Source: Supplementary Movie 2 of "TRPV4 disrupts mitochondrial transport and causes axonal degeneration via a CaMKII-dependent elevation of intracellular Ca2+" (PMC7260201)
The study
The authors express human TRPV4, either wild type or carrying a mutation found in patients with inherited neuropathy (R269C), in Drosophila neurons and in cultured mouse neurons, and test what the channel does to them.

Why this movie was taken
It is one of four movies comparing calcium signals in class IV dendritic arborization (C4da) sensory neurons with different TRPV4 transgenes. It shows C4da axonal projections in the ventral nerve cord of a dissected larva in HL3 saline with 2.0 mM calcium. The genotype is not printed; from the order of the movies it is probably wild-type TRPV4 (moderate expression), but this is not certain. The neurons express membrane-tethered (myristoylated) GCaMP5, shown in grey, brighter when calcium rises. No agonist is mentioned for these recordings. Single panel, widefield, 63x oil objective, 4 frames per second for about 1 min; the clock is in seconds. Scale bar 10 µm.

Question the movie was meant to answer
Does the calcium signal in these axonal projections change over the minute without added stimulation, and if so where and how often?

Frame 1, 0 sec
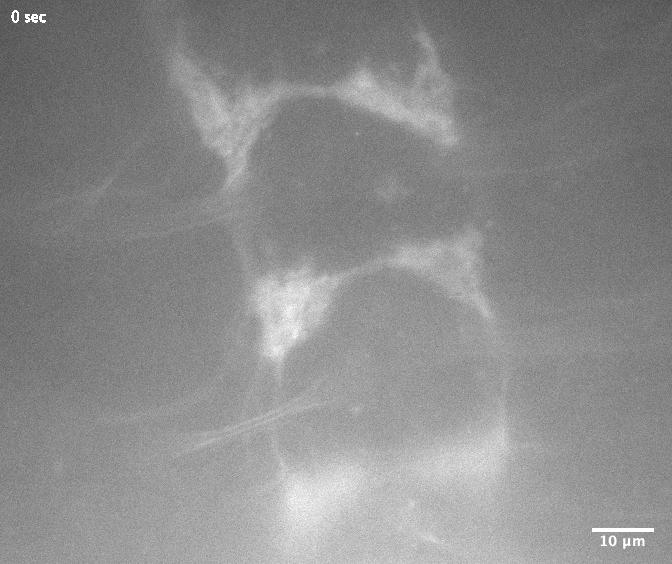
These are the central ends of larval class IV da neurons, nociceptors whose dendrites tile the body wall. Their axons run in the segmental nerves to the ventral nerve cord, where known anatomy has three neurons per hemisegment converge on a neuropil, with branches that cross the midline and others that link neighbouring segments. That ladder is visible here: paired terminal fields joined by thin commissures, faint longitudinal axons between segments, and fine processes at the sides that are probably incoming axon bundles. Normally, spikes from the periphery open voltage-gated calcium channels in these terminals and drive transmitter release onto second-order neurons.

TRPV4 adds a calcium-permeable cation channel that could let calcium in directly or depolarise the axon until it fires. With no agonist mentioned, the test is whether the channel's own activity, in 2 mM external calcium, raises axonal calcium.

For now the axons show only a starting level. The membrane-tethered GCaMP5 outlines every terminal field, brightest in one field of the middle segment, but that may reflect densely packed membrane or more reporter as easily as higher calcium. The posterior-most or anterior-most rung at the edge is out of focus, so its diffuse glow cannot be compared with the others. Only change over time can reveal calcium activity.

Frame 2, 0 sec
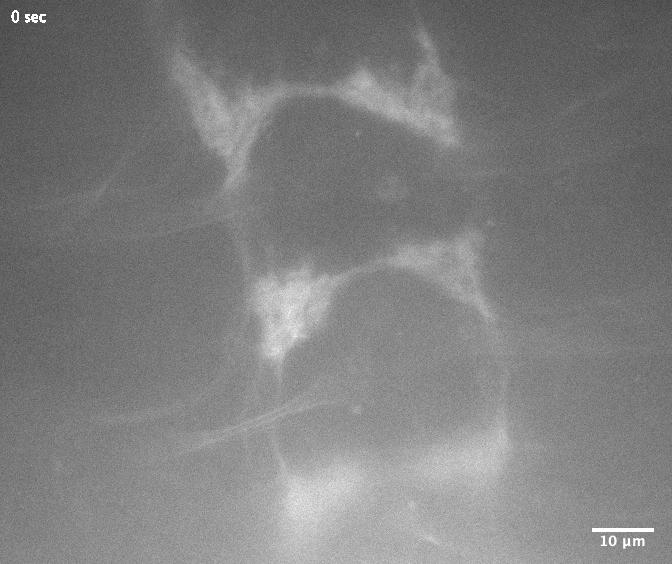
The C4da axon terminals show no calcium event in this fraction of a second. The whole field dims by about a tenth, terminals and the tissue between them alike, and the brightest field of the middle segment keeps its rank and internal pattern. A calcium change should alter the axons relative to their surroundings, so this shared loss is more likely early bleaching of the tissue haze or a change in illumination. The fine bundles at the sides stay where they were, so the nerve cord is holding still.

If TRPV4 is open at rest, its influx could still be balanced by calcium pumps and exchangers, giving a steady level that GCaMP brightness alone cannot reveal. GCaMP5 signals typically rise over tenths of a second and decay over about a second, so so short a quiet interval says little about how often these axons fire.

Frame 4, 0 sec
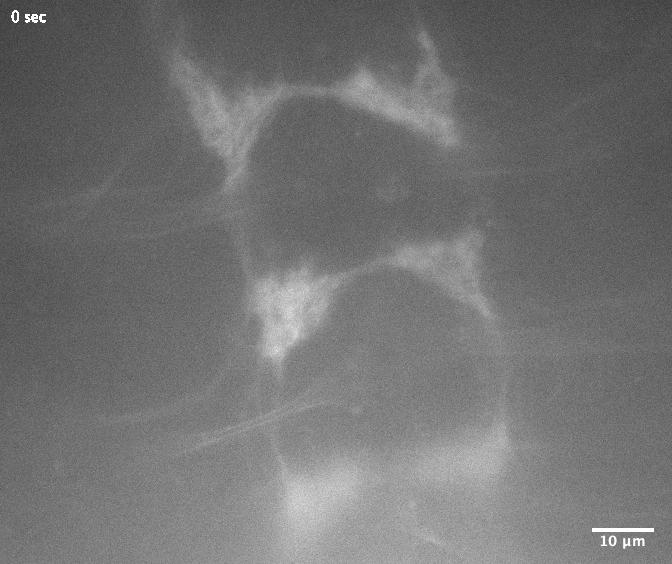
The C4da terminals are still at rest, with no calcium rise in any in-focus field or commissure. Most of the continuing dimming belongs to the haze around them: measured against the tissue just beside each field, the axons' own GCaMP5 signal holds to within a few percent, and the densest terminal field of the middle segment stays brightest. That fits bleaching of tissue autofluorescence at the start of illumination, with little loss of reporter and no marked fall in axonal calcium. In widefield some of the haze is out-of-focus axon light, so a very small change cannot be excluded.

The fine lateral bundles and the terminal fields both keep their places, so nothing is yet pulling on the nerves.

If wild-type TRPV4 is present, it has not yet driven a visible calcium transient here. Less than a second has been sampled, so infrequent events could easily have been missed.

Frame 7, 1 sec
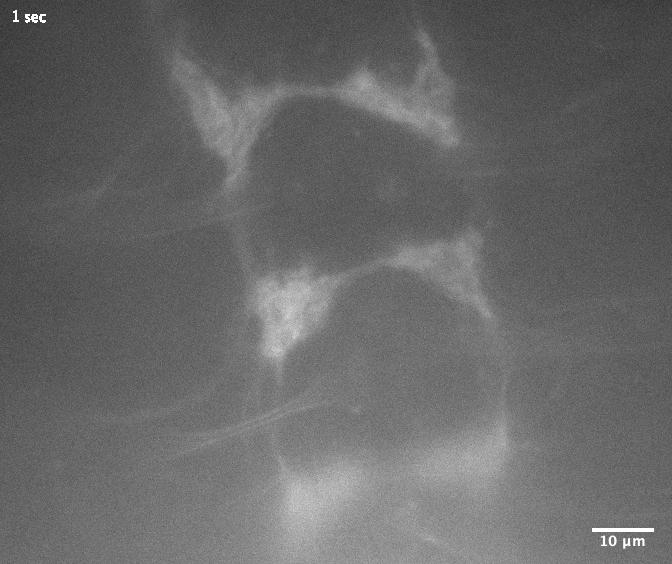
The C4da terminals stay quiet through this first second, with no in-focus terminal field or commissure brightening. The haze of the surrounding tissue keeps falling, as bleaching autofluorescence would, while each field's signal above its own surroundings stays level; a GCaMP5 transient would lift one field and then decay. The densest field of the middle segment keeps its internal pattern, so no subset of its branches has visibly loaded with calcium on its own.

The thin lateral fibres hold still. One has crossed the longitudinal axons from the start without visibly joining a terminal field, whereas another curves in and runs along the tract toward the densest field, as an incoming axon bundle should. They are therefore probably a mixture, some of them C4da axons and others nerve fibres or autofluorescent tracheae at another depth.

If TRPV4 is present and conducting, any influx has so far stayed below what this reporter reveals.

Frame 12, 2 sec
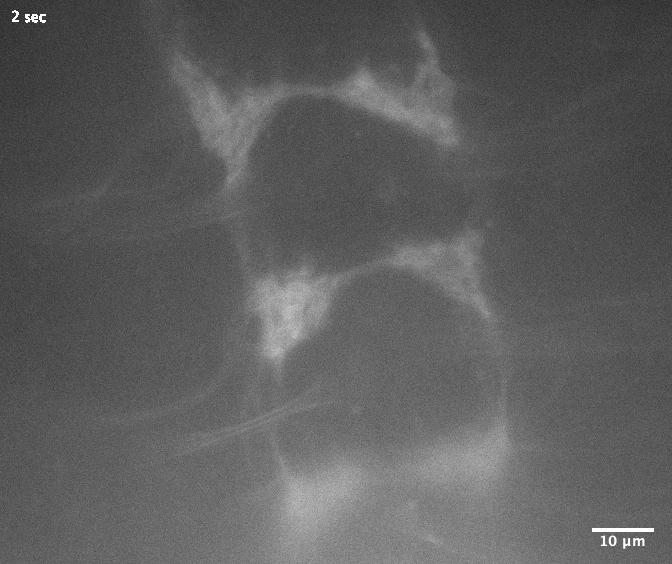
The C4da terminals remain quiet through the second second. No in-focus field brightens on either side, no signal spreads along the commissures, and the densest field of the middle segment keeps its internal pattern while the tissue haze goes on fading and the axons' own signal holds level. A burst of spikes invading the terminals, or a cluster of channels opening together, should have raised GCaMP5 in particular branches above their neighbours, and none does so.

Such quiet is plausible for nociceptors without a stimulus. Tethering the reporter to the membrane favours detection of calcium just beneath it, where TRPV4 influx would arrive, but single spikes or scattered channel openings could still be lost in the noise and the out-of-focus light.

The lateral fibres and the longitudinal axons stay in register, so the preparation is still and any brightening here could not be blamed on movement.

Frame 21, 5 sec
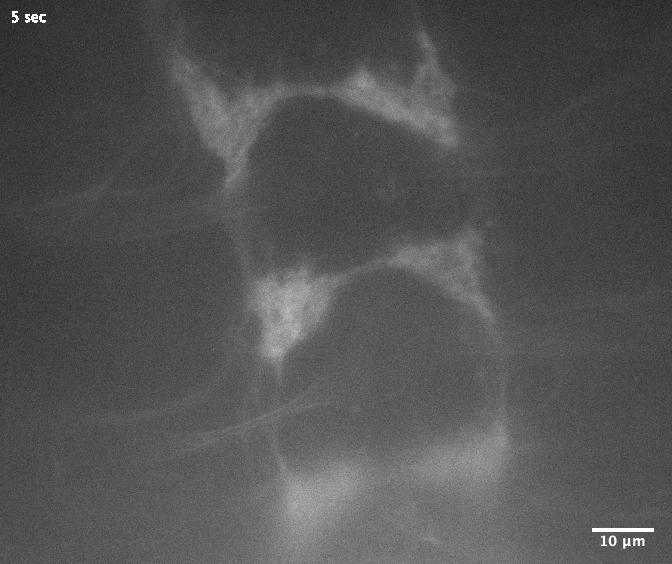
The four in-focus C4da fields show no clear transient of their own over three more seconds. At about 4 seconds the out-of-focus rung and the haze around it glow slightly more and the densest field rises by about 3%, but the ladder shifts by about 0.1 µm at the same moment, so a small movement explains this as readily as calcium. The two sides of each segment keep their relative brightness, and no spike burst from one hemisegment has visibly loaded these terminals.

The terminals stand out better because the tissue around them has lost about 40% of its light since the start, while the axons' signal above it has hardly changed. Autofluorescence is therefore bleaching much faster than GCaMP5. With so little reporter lost, a large slow calcium rise should have shown itself, and none has.

Five seconds without a clear event argue against large spontaneous events as frequent as one every second. Rarer events remain possible, whether or not TRPV4 leaks steadily at rest.

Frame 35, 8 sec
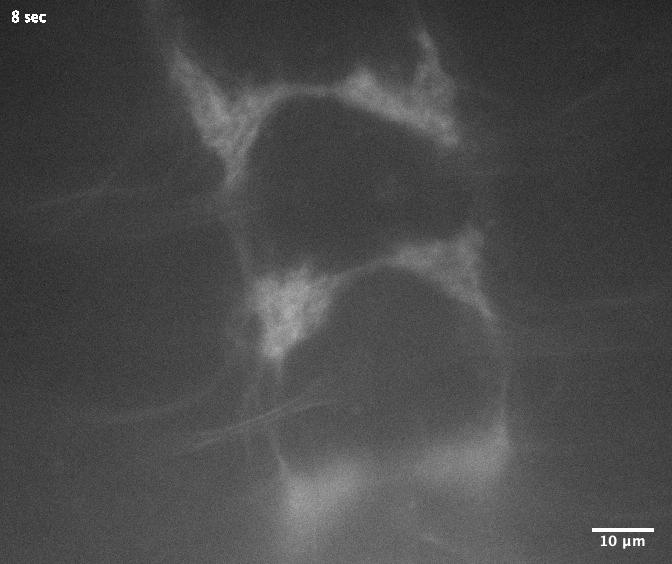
One C4da terminal field begins to load with calcium at the end of this interval. From about 8.25 seconds, in the segment beyond the middle one and on the same side as the densest field, the terminal strands stand out and the field's GCaMP5 signal gains a little over a tenth by 8.5 seconds. Its partner across the midline does not follow and the ladder is still, so focus drift is a poor explanation. A spike train arriving in one or more axons of that hemisegment, opening voltage-gated calcium channels, is probable; local TRPV4 opening is possible.

An earlier brightening at 6 to 7 seconds is harder to read. Two other fields gain 5 to 6% while the ladder moves about 0.2 µm along the cord and returns, so a focus change or tissue pull may produce it.

With about three C4da neurons expected per hemisegment, the four in-focus fields should carry axons from roughly a dozen nociceptors. Most of them remain at their resting level here.

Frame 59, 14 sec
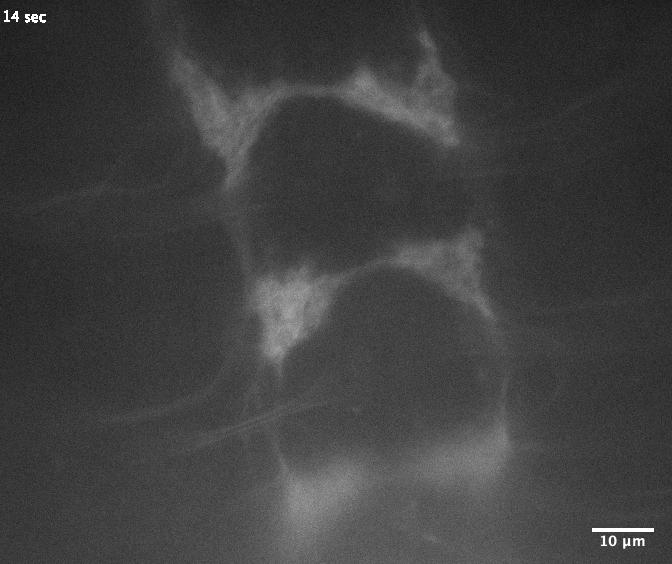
A group of C4da terminals goes through a full spontaneous calcium transient. The field in the segment beyond the middle one that had begun to brighten peaks at about 9.25 seconds, some 23% above its resting GCaMP5 signal, and is back near rest by 11 seconds. The rise fills its branching strands and reaches into the commissure, while the partner field across the midline stays level. The densest field of the middle segment, on the same side, gains about 5% roughly when the first field peaks.

A rise lasting about a second is longer than one spike should give with this reporter, so a spike burst opening voltage-gated calcium channels is probable, with pumps and exchangers clearing the calcium afterwards. Axons that branch between segments would carry part of the signal to the next field, though a second neuron could also have fired. TRPV4 could have supplied the depolarisation or part of the calcium, but these frames cannot tell.

From 11 to 14 seconds the in-focus fields are quiet again.

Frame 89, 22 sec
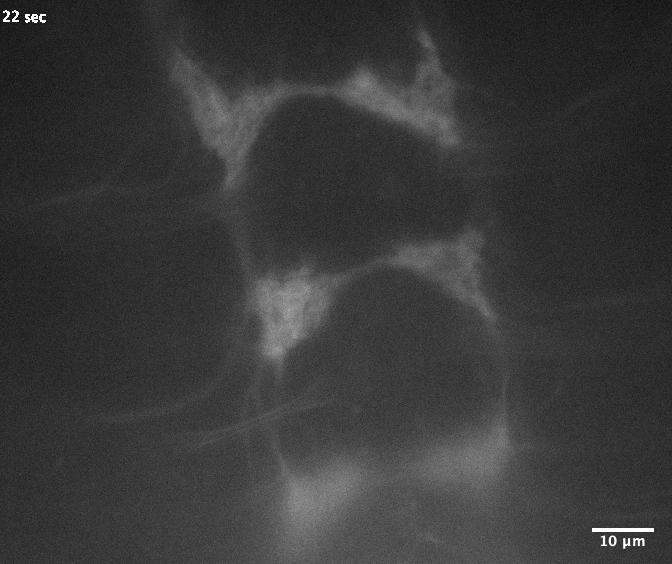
C4da axons on the side opposite the densest field fire again at about 20.5 seconds. GCaMP5 rises together in the out-of-focus rung, by about 11%, and in thin strands of the middle segment's weaker field, by about 6%, and decays within a second. A fainter rise with a similar pattern occurs at 16 seconds. Appearing in the same strands twice, and in two segments at once, it probably belongs to one axon or a small group that branches between segments, with spikes carrying the signal.

At 15 seconds a small spot in the commissure of the segment beyond the middle one brightens for about a second without spreading. A calcium microdomain could do this, as could a particle entering focus.

Neither the densest field nor the fields of the farther segment show a large event. These axons are therefore intermittently active without added stimulation. Class IV neurons in larval preparations are known to spike spontaneously (PMC4786431), so this need not require TRPV4.

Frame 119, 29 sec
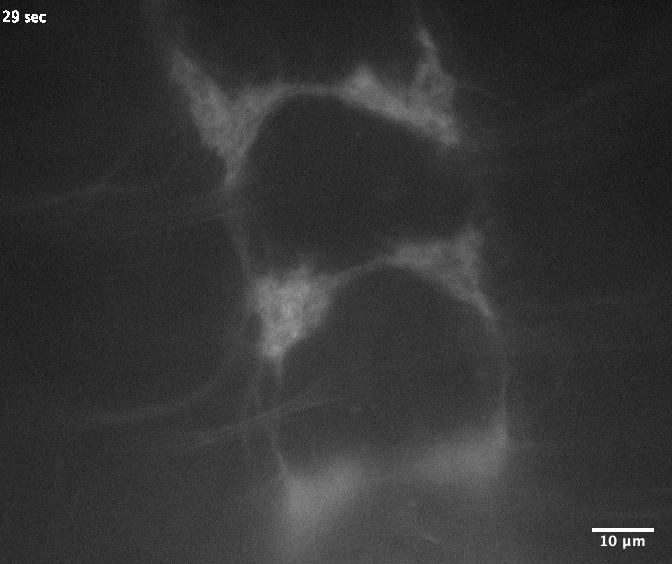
Two C4da fields on the same side of the cord load with calcium together at about 27 seconds. GCaMP5 in the densest field of the middle segment jumps by about 10%, and in the neighbouring out-of-focus field by about 15%, within the same quarter of a second. Both dip, rise again at about 28 seconds and return to rest before 29. In the middle segment some signal also enters the commissure.

So simultaneous a start in fields tens of micrometres apart is too fast for calcium to diffuse between them. Spikes in axons that link the two segments are probable, arriving as two closely spaced bursts, with voltage-gated channels admitting the calcium and pumps and exchangers clearing it. The other in-focus fields show at most weak changes.

The terminals therefore remain excitable after dissection. Whether the bursts start in dendrites on the body wall, in cut or strained nerve, or through TRPV4 depolarising the axon cannot be told from the terminals alone.

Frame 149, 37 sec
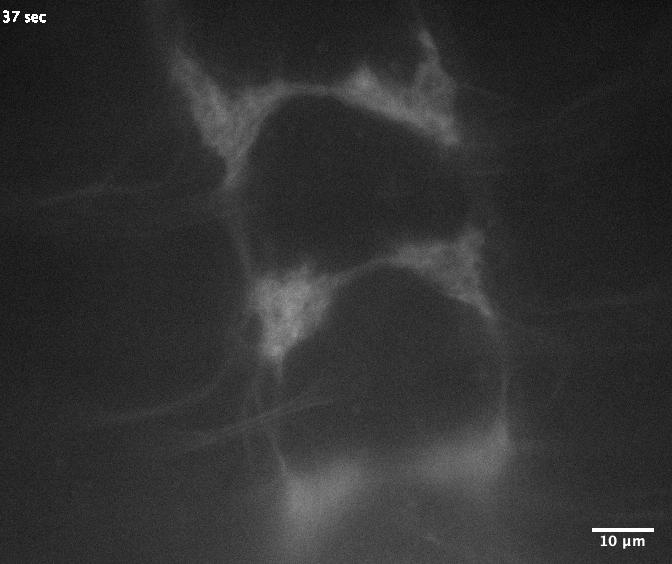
The C4da field in the out-of-focus rung, on the densest field's side, fires twice in quick succession. Its GCaMP5 signal peaks near 34.75 seconds, falls, and peaks again near 35.75 at about 19% above rest, with a weaker rise across the midline, and then decays by 37. The ladder is still, and blur makes this a lower limit. Paired bursts in the same field suggest repetitive firing by one neuron or a few, with calcium partly cleared between them.

At about 37 seconds two small spots light up together, one in a commissure and one in a process of the next segment, and fade within about a second. Synchrony favours local calcium rises over two unrelated particles.

Between 30 and 32 seconds several fields gain 5 to 6% while the ladder moves by up to half a micrometre, so that change may come from movement.

Standard HL3 contains about 20 mM magnesium, which blocks calcium channels (PMC11699522), yet these axons still fire. In other cells TRPV4 opens with warmth, cell swelling or lipid signals, none of which is controlled here.

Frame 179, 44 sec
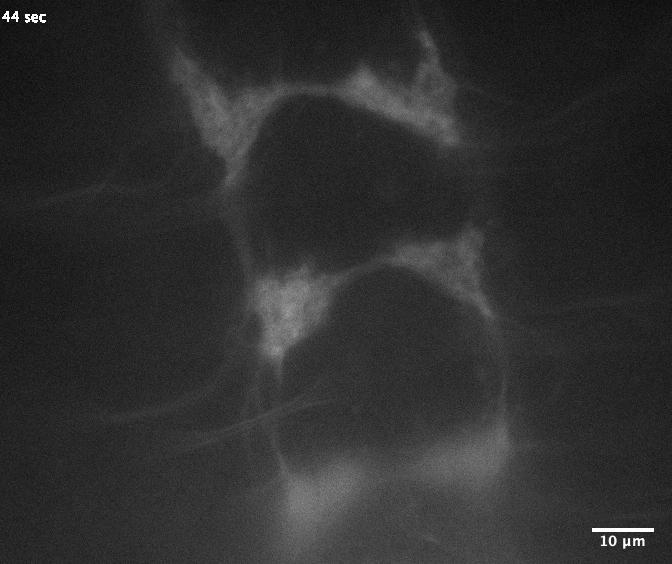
C4da calcium activity is mostly local in this interval. A small spot brightens in the commissure of the segment beyond the middle one at about 39 seconds, and a second, in the inner end of the neighbouring field, from about 40 to 41.5 seconds. Neither spreads through its field, and the ladder is still. Calcium entry confined to a bouton or short branch could do this, through voltage-gated channels, TRPV4 or release from stores, though a bright particle passing through focus remains possible.

Only weak field-wide changes accompany them: about 5% at 42 seconds in the out-of-focus field on the densest field's side, and a fainter one across the midline soon after. The densest field keeps its branch pattern.

Such activity does not identify the transgene, because wild-type channels, mutant channels or ordinary nociceptor firing could all give it. R269C is reported to raise baseline calcium in cultured human cells (PMC7933254), so comparison with the matching recordings is what would give these events their meaning.

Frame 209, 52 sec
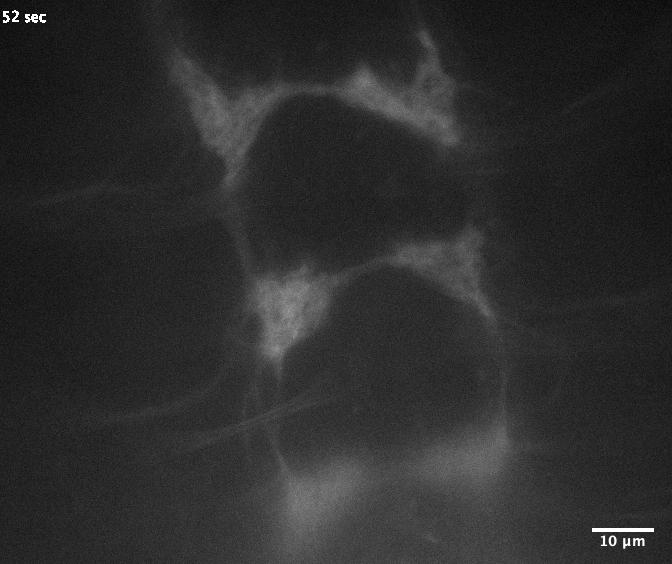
The C4da axons of the out-of-focus rung fire again. GCaMP5 rises on both sides from 45 seconds, reaching about 12% at 45.75 on the side opposite the densest field, and decays by 46.5. At 47.5 seconds that side rises more weakly together with thin strands of the middle segment's weaker field, the same pairing seen at 16 and 20 seconds. Recurrence of one pattern supports repeated bursts in the same branching axon or axons rather than calcium rises scattered at random. From 48 to 52 seconds the fields are quiet.

The axons also keep their form: the thin connectives between segments stay continuous, without visible beading or swelling, and the densest field of the middle segment keeps its branches. In other neurons, severe calcium overload can bead axons within minutes and activate proteases that break them down over longer times. Nothing here suggests that, although mild overload would leave no visible mark in under a minute. Each rise recovers within a second or two, so pumps and exchangers still clear what enters.

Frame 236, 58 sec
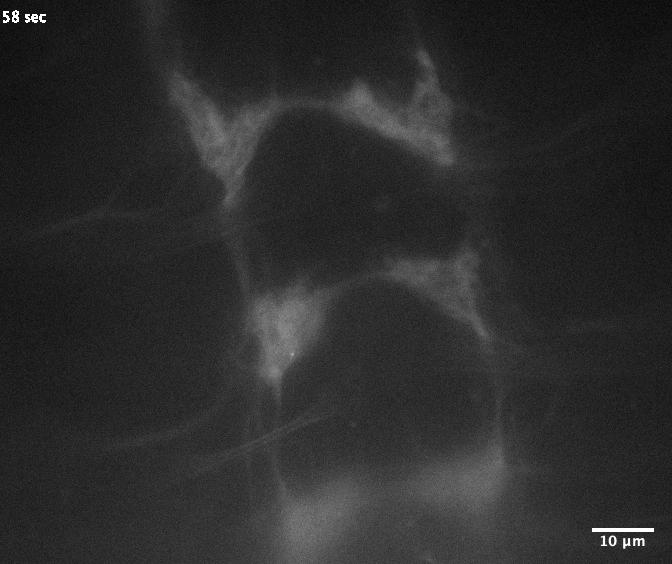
The C4da axons show a local and then a shared calcium event before the tissue moves. A small spot in the narrow outer process of one field beyond the middle segment brightens at 52.75 seconds, peaks near 53.75 and is gone by 55, without spreading. A brief opening of TRPV4 or voltage-gated channels in one branch could do this; so could a particle passing through focus. At 55 seconds the side opposite the densest field rises in the out-of-focus rung, by about 12%, together with strands of the middle segment's field, by about 8%, repeating the pattern of 16, 20 and 47 seconds.

At 57 seconds all four in-focus fields gain 5 to 10%, just before the ladder shifts about 3 µm along the cord between 57.5 and 58.75. The lateral fibres move the same way, slightly farther, as if body-wall muscle pulled on the nerves. The brightening could be calcium preceding a contraction or the start of a focus change.

A faint spot already present in the densest field becomes bright during the shift, so refocusing explains it as readily as calcium.

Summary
Larval C4da nociceptors send axons from the body wall to the ventral nerve cord, where they form paired terminal fields joined by commissures and longitudinal axons. Spikes open voltage-gated calcium channels there and drive transmitter release; TRPV4, if present, could add calcium directly or depolarise the axons, while pumps and exchangers remove it. The axons fire intermittently through the minute. Membrane-tethered GCaMP5 rises by about 5 to 23% in particular fields and recovers within one to three seconds: near 9 seconds in one field beyond the middle segment, near 27 seconds in the densest field and its out-of-focus neighbour together, near 35 seconds twice in that neighbour, and at 16, 20, 45 to 47 and 55 seconds on the opposite side. Smaller spots brighten locally. Between events the axons' signal above their surroundings stays nearly level; the strong fade of the movie is mostly loss of tissue haze. From 57.5 seconds the ladder moves about 3 µm along the cord.

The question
Yes, the calcium signal changes without added stimulation. While the cord is still, about eight transients or bursts occur in 58 seconds, each largely in axons of one side and often in two neighbouring segments together. The clearest peak at 9.25, 20.5, 27, 34.75 with 35.75, 45.75 and 55 seconds. Local spots appear at about 15, 37, 39, 40 to 41 and 53 seconds. Changes at 4, 6 to 7, 30 to 32 and after 57 seconds coincide with or directly precede movement and stay ambiguous. Single spikes, a steady leak and slow rises of roughly a tenth remain possible. The genotype is uncertain. The three companion recordings, measured in the same way, also contain transients while the cord is nearly still, so the activity alone cannot be assigned to wild-type TRPV4.

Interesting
One pattern, the out-of-focus field opposite the densest side plus thin strands of the middle segment, recurs at 16, 20.5, 47.5 and 55 seconds. It probably marks one branching axon or a few firing repeatedly. Confidence is moderate; labelling single neurons while recording spikes would test it.

The spots at 37 to 41 and 53 seconds could be calcium microdomains in single branches, from TRPV4, voltage-gated channels or internal stores. Confidence is low. A calcium-insensitive membrane marker would expose particles and focus changes; a TRPV4 blocker or calcium-free saline would test the source.

All four in-focus fields brighten by 5 to 10% at 57 seconds, just before the cord moves. Sensory firing around a muscle contraction, stretch acting on TRPV4 and a focus change could each do this. Confidence is low because the movie ends almost at once. Preventing contraction, or controlled stretch with a ratiometric reporter, would separate them.

